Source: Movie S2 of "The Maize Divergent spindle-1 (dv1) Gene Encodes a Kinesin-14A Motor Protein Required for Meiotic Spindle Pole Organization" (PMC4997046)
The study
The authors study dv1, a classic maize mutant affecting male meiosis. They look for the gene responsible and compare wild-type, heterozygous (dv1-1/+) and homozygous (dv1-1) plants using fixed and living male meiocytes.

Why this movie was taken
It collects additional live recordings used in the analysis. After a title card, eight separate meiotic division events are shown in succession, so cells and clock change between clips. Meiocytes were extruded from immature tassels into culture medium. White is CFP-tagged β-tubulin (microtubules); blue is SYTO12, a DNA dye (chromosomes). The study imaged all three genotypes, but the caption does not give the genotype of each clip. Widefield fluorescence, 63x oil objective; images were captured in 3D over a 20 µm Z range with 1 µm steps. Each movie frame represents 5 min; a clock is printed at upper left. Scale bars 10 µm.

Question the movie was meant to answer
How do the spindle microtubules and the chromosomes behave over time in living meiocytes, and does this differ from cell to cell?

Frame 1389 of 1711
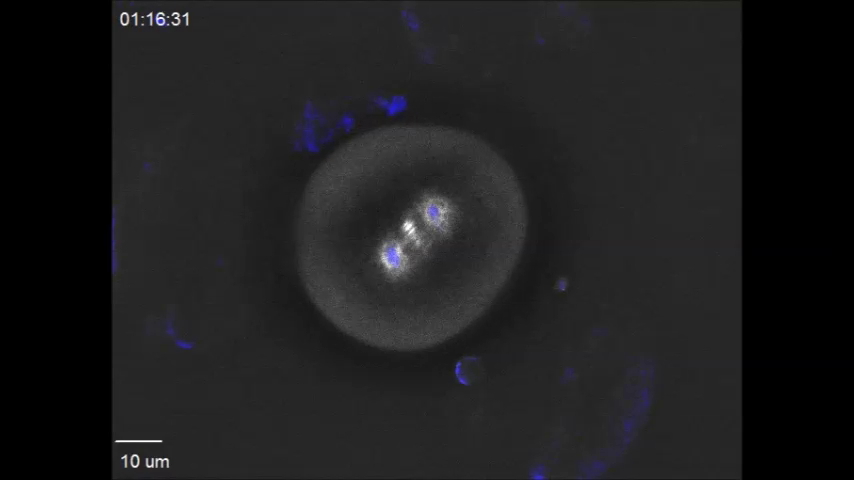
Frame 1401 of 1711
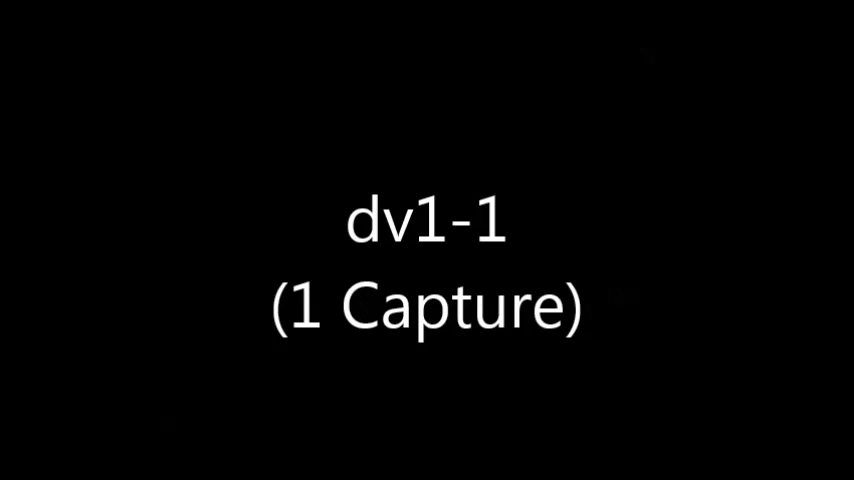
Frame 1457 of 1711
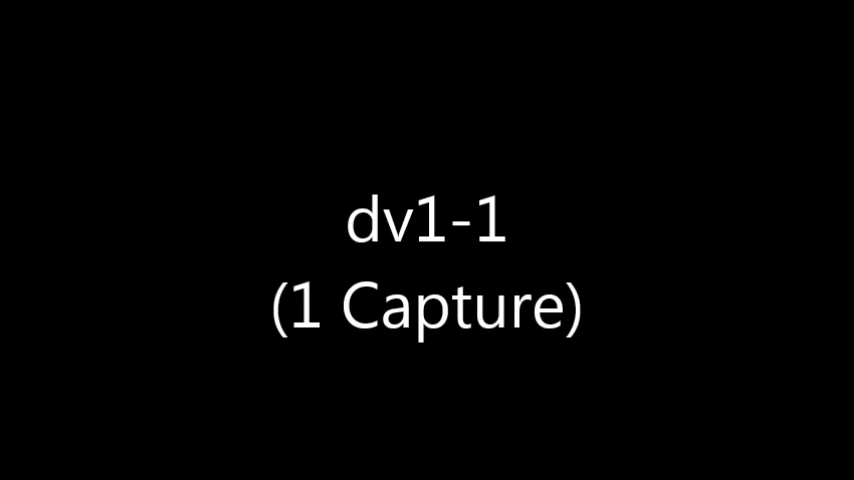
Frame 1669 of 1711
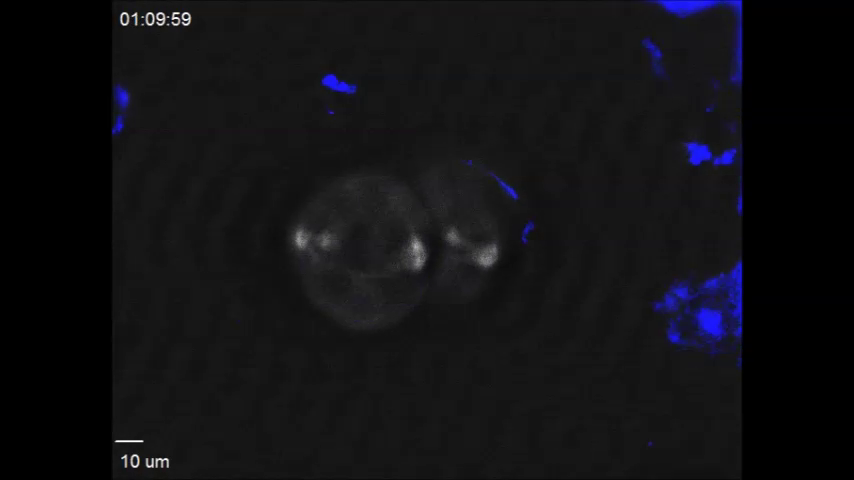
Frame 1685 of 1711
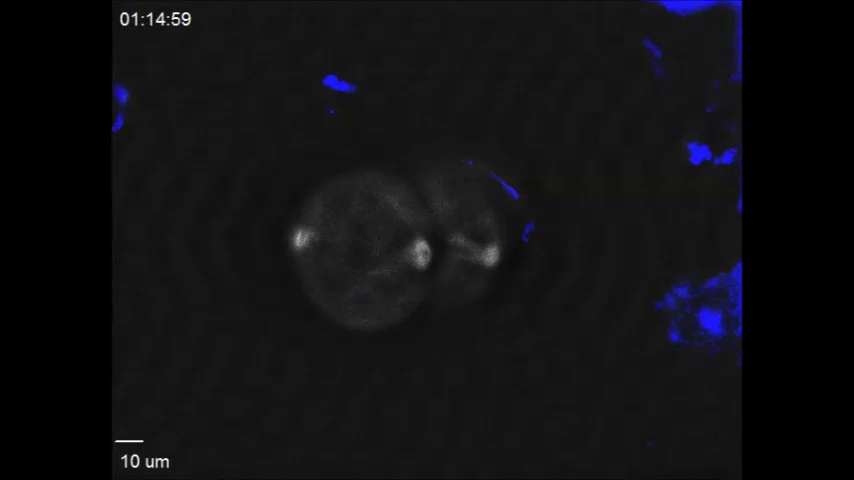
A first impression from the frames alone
A third microtubule cluster appears inside an already cleared phragmoplast and shifts toward one edge before vanishing. At 0:40 the array has two bright edges and only faint signal between them. At 0:55 a distinct inner cluster is present. At 1:10 a smaller inner spot lies close to the edge far from the adjoining cell, and by 1:15 it is gone. The outer edge on that side hardly moves meanwhile. If this is one structure, it could be a second, trailing ring of microtubules that re-forms in the cleared zone to repair or complete a patchy cell plate, which a simple single-ring picture does not predict. A faint curved strand also runs between the edges, so a tilted or dented single rim crossing the focal plane is a strong alternative.

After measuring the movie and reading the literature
Inner microtubule spots may be ordinary ring pieces
In one dividing mutant maize cell, bright microtubule spots do appear between the two edges of the division ring, but they are at least two pieces and arrive as other things in the picture enter and leave view, so pieces of the ordinary ring are more likely than a second repair ring.

The test that would settle this, a 3D reconstruction, cannot be run: only the rendered movie is available, and the paper does not say whether it is a plane or a projection.

A dividing plant cell builds its new wall with the phragmoplast, a microtubule disc that hollows into a ring and widens to the old wall. In side view a ring shows two bright edges. The first reader saw a third cluster between them in one dv1-1 meiocyte and suggested a second, repairing ring.

The cluster is real in 1 of 1 larger cell. Two peaks at 0:40 become three, the inner one growing from prominence 6 to 28 to 73 between 0:45 and 0:55, as sharp as the edges. The clock is regular.

The described movement is not right. At 1:00, skipped in the stills, the bright cluster has moved toward the neighbouring cell and a second patch lies on the other side. At 1:05 that side is bright and the first nearly gone; at 1:10 it lies by the far edge. The kymograph forks. The 0:55 and 1:10 spots are different pieces, one of the reader's refuting conditions.

An ordinary ring is favoured, moderately. A strand joins the edges, and the smaller cell has a spot joined to its own edge. Corrected for display gain, the nuclei fade and unseen debris enters view just as the cluster arrives. I infer, but have not shown, a depth change bringing the near or far rim into view as it opens.

Several measurements go against that. The stack covered 20 um, the ring 37-44 um, so a circular ring's near and far sides should lie outside a centred stack. The strands are not symmetric about the axis. The left piece brightens. The edges stay bright throughout. The debris is still in view at 1:15 when the spots are gone, so depth alone cannot explain their loss. Retained or re-formed interior microtubules therefore remain possible.

Controls are thin. Of 2 wild-type cleared rings, 0 show a re-emerging peak, but both were below 20 um wide. None of 5 heterozygous clips reaches a wide ring. With 1 homozygous clip, no link to kinesin-14A can be drawn.

The paper measures spindles and chromosomes, not phragmoplasts. Rings that become discontinuous as the plate attaches unevenly are described in Arabidopsis; retained interior components and branching phragmoplasts are known in mutants. The likeliest reading is ordinary.

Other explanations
(1) Leftover or lagging-zone microtubules inside the ring, regrouped rather than newly formed: about 0.25. For: sharpness, on-axis position, stack geometry, edges unaffected. Against: the zone had fallen close to background at 0:40-0:45. (2) A second trailing ring or patch re-forming to complete the plate (first reader): about 0.12. For: two inner spots diverging behind the edges is what a small inner ring cut by a plane would give; signal rises from near baseline. Against: the spots differ in brightness and timing, the scene changes at the same moment, no plate marker, 1 clip. (3) Noise, compression, bleaching or splice: about 0.02. Against: prominence up to 73, inner peak at six successive time points from 0:45 to 1:10, regular clock. (4) Cell stress in culture or material from the adjoining cell: about 0.06, not testable; the cluster starts mid-cell, not at the contact.

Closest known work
Nearest: PMC10355833 (opened in passages). Arabidopsis root cells: after one-sided attachment of the plate the ring becomes a 'discontinuous phragmoplast', and attachment is not synchronous round the edge. Same: a ring that breaks into pieces. Differs: mitosis, 3D data, membrane marker. Left as new if my reading holds: only the setting, one maize male meiocyte. Its sac9-3 mutant also grows a branch from the inner MAP65-3 domain ('ectopic reactivation of the phragmoplast'), the nearest precedent for the novel reading, but that branch fuses at an ectopic wall site. PMC7866812 (opened in passages): katanin mutant fra2, persistent phragmoplasts and plates with gaps; fixed cells, persistence not reappearance. PMC11074315 (opened in passages): aur1 aur2, slow disc-to-ring change with MAP65-3 kept at the centre. PMC10998459 (opened in passages): central cell-wall islands in male meiosis of basal angiosperms, not found in the monocots and eudicots surveyed; walls, not microtubules. PMC4171706 (opened): the passages found did not bear on this. PMC11234383, PMC10360171 and PMC6559805: search results only.

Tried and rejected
A first kymograph of the wild-type clips used a misplaced axis; redone. A flat, centred tilted ring does not fit the strand positions. Cell-rim sharpness as a focus gauge fell only from 1.84 to 1.61 between 0:40 and 1:05 and is inconclusive. Raw blue debris area follows display brightness, so nuclei and new debris were re-measured relative to unchanged debris; a second, unneeded part of that script failed on a missing frame and is not used. Searches for a reappearing inner or secondary phragmoplast found no direct report.

